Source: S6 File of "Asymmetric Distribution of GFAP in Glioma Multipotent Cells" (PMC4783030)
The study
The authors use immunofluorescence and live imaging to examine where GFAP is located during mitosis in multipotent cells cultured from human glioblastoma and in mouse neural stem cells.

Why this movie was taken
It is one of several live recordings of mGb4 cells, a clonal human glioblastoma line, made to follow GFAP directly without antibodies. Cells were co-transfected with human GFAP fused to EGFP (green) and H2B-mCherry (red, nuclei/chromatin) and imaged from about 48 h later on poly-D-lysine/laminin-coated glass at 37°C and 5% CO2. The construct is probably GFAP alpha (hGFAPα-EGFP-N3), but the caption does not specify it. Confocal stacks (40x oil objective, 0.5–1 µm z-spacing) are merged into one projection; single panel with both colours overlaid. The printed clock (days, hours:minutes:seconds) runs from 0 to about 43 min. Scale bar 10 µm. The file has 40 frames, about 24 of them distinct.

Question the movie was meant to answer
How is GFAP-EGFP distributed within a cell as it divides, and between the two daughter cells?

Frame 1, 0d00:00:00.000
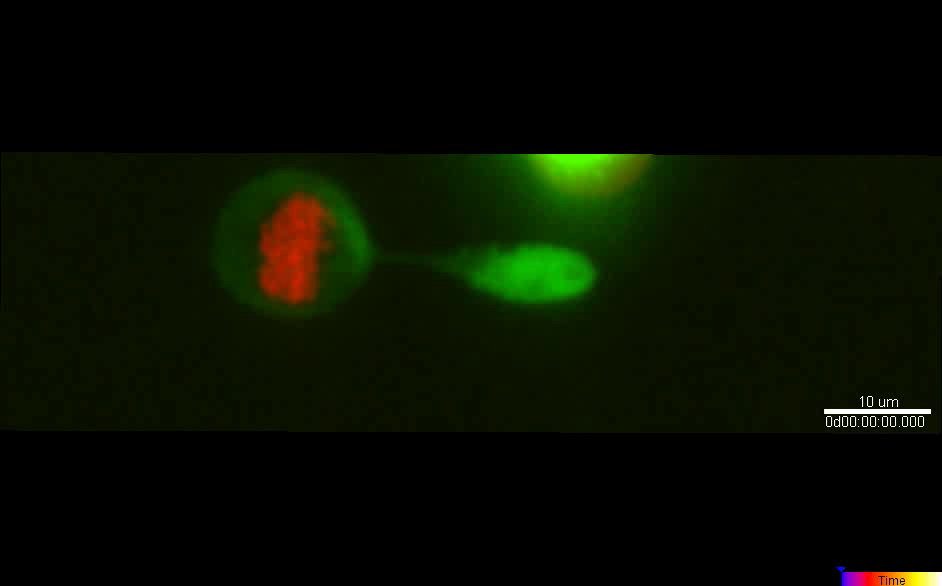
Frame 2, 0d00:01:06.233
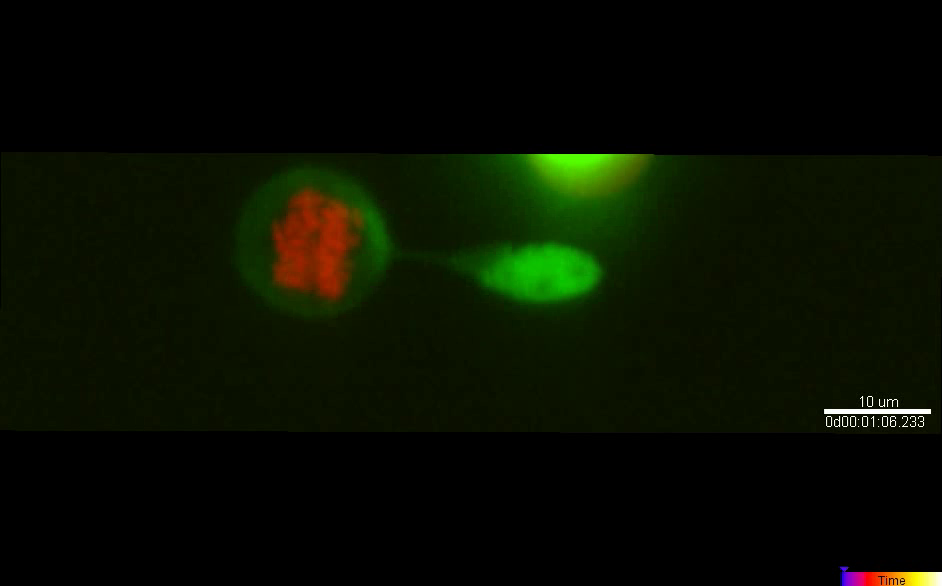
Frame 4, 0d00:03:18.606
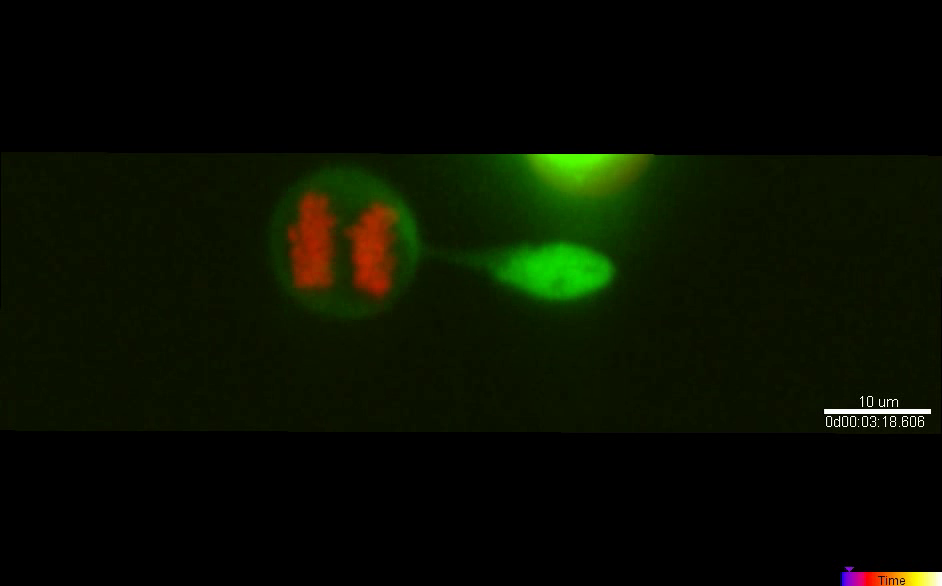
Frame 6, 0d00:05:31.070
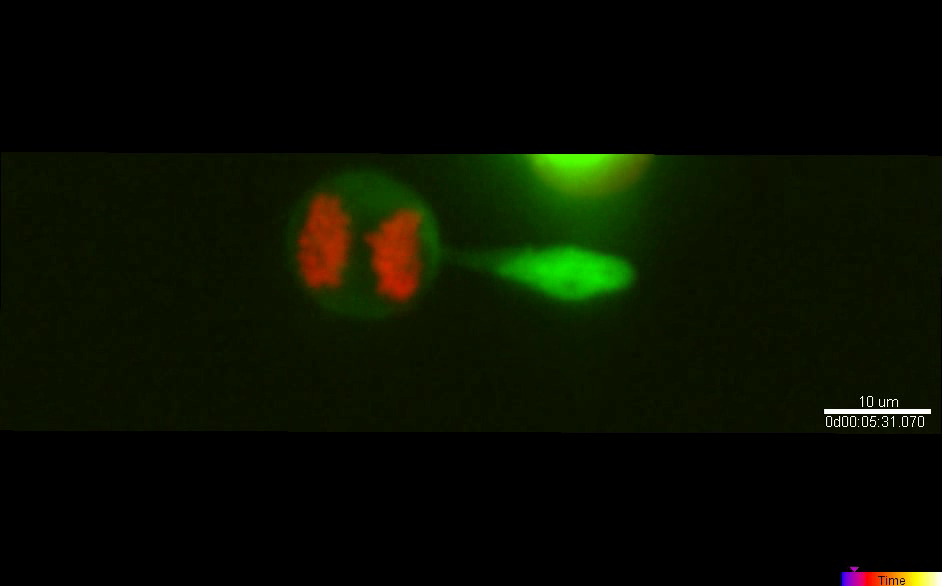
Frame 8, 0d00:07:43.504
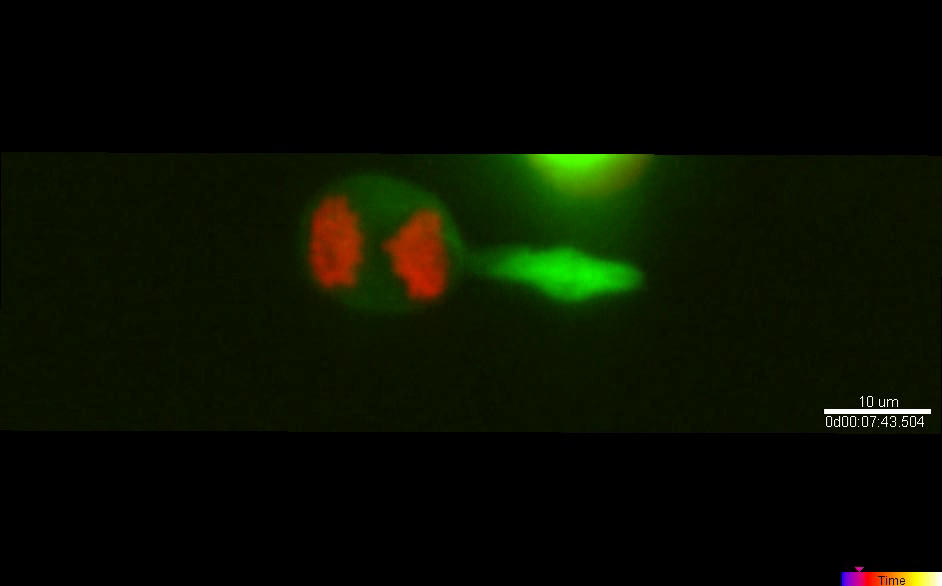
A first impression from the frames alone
The soma catches up with a leading swelling while chromosomes segregate, like nucleokinesis superimposed on anaphase and cytokinesis. Seen: the round body advances about 6-7 µm toward the swelling in the first 5.5 min, while the swelling's tip also advances and sharpens and the neighbouring cell stays still. Later (frames 10-14) the tip nearly stops, the body closes the gap, and the strand shortens until the swelling merges with the near daughter. Established: migrating neurons and some glioma cells move by forming a swelling in the leading process and then pulling the soma into it, and outer radial glia translocate the soma around mitosis. Inference: the interphase-type migration cycle may keep running in the retained process while the body is rounded and dividing, so the cell is not mechanically paused for mitosis. The forward movement of the swelling argues against simple strand recoil.

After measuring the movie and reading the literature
A dividing glioma cell travels toward its process
In one filmed tumour cell, the rounded body moved about 15 micrometres toward a bright swelling while dividing, and the swelling itself crept forward until one daughter merged with it.

First, what is missing: no test here shows what moves the cell. The strand was not cut, and there is no myosin, actin, adhesion, membrane or centrosome marker. The behaviour is seen in one cell, and is absent in the two other process-bearing cells that could be measured.

In that one cell the movement is real. A rounded body is joined by a thin strand to a bright GFAP-rich swelling. The chromatin midpoint travels 6.2 µm toward it by 5.5 min and 15.5 µm by 18.8 min. The cell outline moves too, 4.9 µm in 3.3 min at constant area, while a neighbour's edges stay within about 0.5 µm. This is neither lateral drift nor a spindle sliding in a still cell. Motion lasts through cytokinesis, and the far chromosome plate is carried about 10 µm against its expected anaphase direction. The swelling advances about 4.9 µm, both edges moving, without losing GFAP signal. 'The tip nearly stops' holds only for the bright part, which slows to half speed while a faint process starts growing ahead of it.

The simplest reading is that the retained process is attached and advancing and the weakly held body is drawn along it. The far daughter stops when the bridge thins at 14-16 min while the near one continues, as expected if it was towed. That is inference. Speed is highest at the start, as in elastic recoil, and a front moving by its own traction does not exclude a passive tether. 'Nucleokinesis superimposed on mitosis' is untested. Against continued migration, after 19 min the midpoint drifts back 3.4 µm and the bright tip later retracts.

In the EGFP control with two opposed processes the midpoint moves 0.3 µm, and in S5 about 1-2 µm. Balanced pulls could explain this, but these are single cells. S4 and S11 give no test.

The paper uses S6 only as an example of unequal GFAP and does not describe the movement; Fig 3B shows other cells. The nearest paper opened describes outer radial glia that jump along their process before dividing. Elongated motile cells keep protrusions in mitosis, while glioma stem cells in slices were reported to pause at division. What remains new is one glioma cell translocating during anaphase and cytokinesis; a glioblastoma report remembered but not found could remove even that.

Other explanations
1. Passive recoil of a mitotic tether, with independent early spreading of the front (the passive form of the main explanation, about 0.35). FOR: fastest at the start (1.8 µm/min, then about 0.8). AGAINST: a second phase near 1 µm/min at 8-12 min. A front moving by its own traction is compatible with recoil behind it, so the first reader's argument against recoil is weak.
2. Ordinary anaphase elongation and respreading alone, about 0.1. It adds to the near plate's motion but cannot carry the far plate 10 µm the same way.
3. Medium flow pushing a tethered body, about 0.08. FOR: debris floats past at 14-23 min. AGAINST: it drifts left and down, opposite to the body (stills supplied with the movie, frames 16-23). Flow before 14 min is unknown.
4. The swelling is a separate cell without H2B label, about 0.07. AGAINST: continuous strand, no large nucleus-sized void, later one body with one labelled nucleus. No membrane marker to settle it.
5. Drift or projection artefact, about 0.03. Lateral drift excluded by the fixed neighbour; z-tilt in the merged stack cannot be checked.

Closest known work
Nearest opened: PMC7467727 (passages). Human outer radial glia 'jump and divide' by mitotic somal translocation, also in dissociated culture with a long primary fibre. SAME: soma moves along a retained process around mitosis. DIFFERENT: normal progenitors; the jump comes before mitosis. Left as new: 1 glioma cell in which it runs during anaphase and cytokinesis while the swelling advances.
PMC7619237 (passages): elongated motile endothelial and neural crest cells keep protrusions in mitosis, the most protrusive even elongating. DIFFERENT: they avoid rounding; here the body is round and translocates.
PMC6503361 (passages): glioma stem cells in slices stop migrating temporarily at division, then daughters rebound. Runs against a general claim; frames were 20 min apart.
PMC3522601 (passages): in interphase Schwann cells, leading-front extension pulls the soma. Not mitosis.
PMC11790904 (search abstract only): process extension raises membrane tension and induces somal translocation in neurons.
From memory, a lead only: mitotic somal translocation reported in glioblastoma outer-radial-glia-like cells. One search did not return it, so it is unchecked and could remove the remaining novelty.

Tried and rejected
Stage drift: rejected, neighbour edges fixed. Phase correlation on the neighbour gave spurious jumps of 5-10 µm, unusable. Spindle sliding in a still cell: rejected for the first 3.3 min by the outline. Swelling emptying into the body: summed green does not fall. S7 chromatin tracking picked up the colour bar in frame 1 and from frame 9, so green outlines were used. S4 tracking failed in 11 of 13 frames and S5 tracking from frame 54. S10 unopened.

